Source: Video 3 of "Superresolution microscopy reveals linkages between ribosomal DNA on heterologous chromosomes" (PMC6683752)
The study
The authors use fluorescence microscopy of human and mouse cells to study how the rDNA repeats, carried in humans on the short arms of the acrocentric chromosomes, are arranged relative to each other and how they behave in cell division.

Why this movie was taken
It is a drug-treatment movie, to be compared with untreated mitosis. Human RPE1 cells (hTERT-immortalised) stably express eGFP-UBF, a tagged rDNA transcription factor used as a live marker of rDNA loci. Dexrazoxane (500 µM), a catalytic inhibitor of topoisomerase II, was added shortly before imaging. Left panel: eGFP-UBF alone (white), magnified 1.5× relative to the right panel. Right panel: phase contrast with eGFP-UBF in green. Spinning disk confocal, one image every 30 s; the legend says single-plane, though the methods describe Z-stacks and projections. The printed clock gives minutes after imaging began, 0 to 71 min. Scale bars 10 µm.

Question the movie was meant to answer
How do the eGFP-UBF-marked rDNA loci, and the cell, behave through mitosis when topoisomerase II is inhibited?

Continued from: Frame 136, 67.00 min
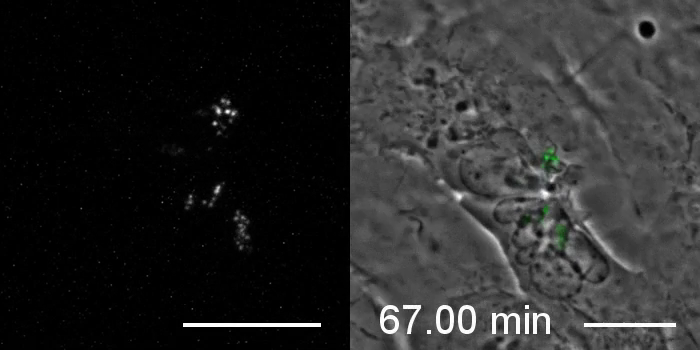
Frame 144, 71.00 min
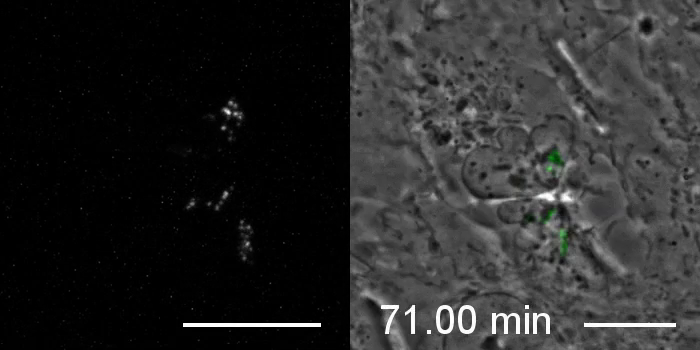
Both daughters now seem to be in early G1 with lobed nuclei. In the one carrying the brightest array, a large smooth lobe and at least two rounded ones share a scalloped outline, with the rDNA at the base of one of them. They sharpen between about 69.5 and 70.5 min as the sister's lobes fade, so the phase focus has probably shifted and revealed existing shape rather than new remodelling. Connected lobes make one misshapen nucleus likelier than several micronuclei.

The rDNA changes little: the brightest array and side pair drift from about 8.5 to 9 µm apart, both still punctate. The beaded trail stays stretched near 2 µm, pointing obliquely toward the boundary, so tethering remains possible and abscission unproven. Summed UBF signal is about equal in the two daughters, much as in the same study's untreated cell, so rDNA was eventually divided in roughly equal amounts, though this does not prove that each sister pair was parted.

Overall, this cell reached metaphase and divided its cytoplasm without a long arrest, but its rDNA lagged at the equator and parted late and unequally in time. In the untreated cell, sister rDNA sets were nearly 6 µm apart within 2 min of parting. Persistent catenation explains the difference best, though not necessarily within rDNA itself.

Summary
Catenated sister DNAs must be unlinked by topoisomerase II before the spindle can part them. eGFP-UBF, which stays on active rDNA through mitosis, shows how these loci fare when the enzyme is inhibited. The cell began in prometaphase with about nine or ten rDNA foci, congressed by about 9.5 min and elongated from about 26 min, so metaphase lasted roughly 16 min or less. Anaphase had probably begun by then, although sisters did not visibly part. A furrow formed from about 28.5 min around chromosomes that had not cleared the equator. From 29.5 to 37 min the rDNA lagged at the waist and separated slowly and unequally, between dark bodies that had moved further toward the poles, while dark strands, probably chromatin, crossed the neck. Furrowing paused at about 4 µm from 33 to 36.5 min, then resumed. Around 40 min the brightest array and the side pair parted faster, leaving a beaded UBF trail pointing back at the neck. The daughters flattened, their arrays loosened into puncta from about 44.5 min, and lobed, probably nuclear outlines remained at 71 min. Abscission was not shown.

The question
With topoisomerase II inhibited, this cell still congressed, furrowed and left mitosis, but its rDNA separated late and incompletely. The contrast with the untreated cell (Video 1) is large: there, rDNA sets were nearly 6 µm apart within 2 min of parting and about 10 µm apart before a furrow formed, whereas here they were only about 2 µm apart when the waist had already narrowed to 10 µm. The ICRF-193 cell (Video 2) also furrowed with its rDNA unparted, and carried the whole set into one side before it spread across the boundary, so the failure is shared by two inhibitors. The legend's "complete lack of rDNA segregation" fits early anaphase here better than the end, when both daughters hold rDNA with about equal summed UBF. The strongest evidence is rDNA held within the neck at 33.50 min and the beaded trail at 42.00 min, still stretched at 71.00 min. Bulk chromatids were impaired too, but the rDNA trailed behind the dark bodies, whereas it travelled with the chromosome masses in the untreated cell. rDNA may therefore be worse affected, though without a DNA label the movie cannot prove it or distinguish sister links from links between different chromosomes. Persistent catenation is the likeliest cause. This is one cell, already in prometaphase, compared with single cells.

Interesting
1. The bright side pair entered one daughter together and the brightest array entered the other (37–42 min), yet summed UBF ended nearly equal, with a ratio of about 1.0 against 1.1 in the untreated cell. The brightest array may be several arrays merged, balanced by the side pair and the beaded trail. Equal totals favour late, roughly even partition over gross loss, but cannot exclude mispaired sisters. Live centromere labelling, followed by rDNA and acrocentric-specific FISH on the same daughters, would test it.

2. The furrow stalled near 4 µm for about 3.5 min while the daughters already respread; the untreated cell's furrow closed without such a pause. Chromatin may physically obstruct the ring, or traction may oppose it. The pause is clear, its cause uncertain. Labelled histone and myosin, with laser cutting of the bridge, could separate these.

3. Both daughters appear to build lobed nuclei, as if envelope sealed around tethered chromatin. I am fairly confident of the shape, less of its origin or whether the lobes are connected. Histone and lamin imaging, plus drug washout at anaphase, would test whether restored decatenation rescues it.

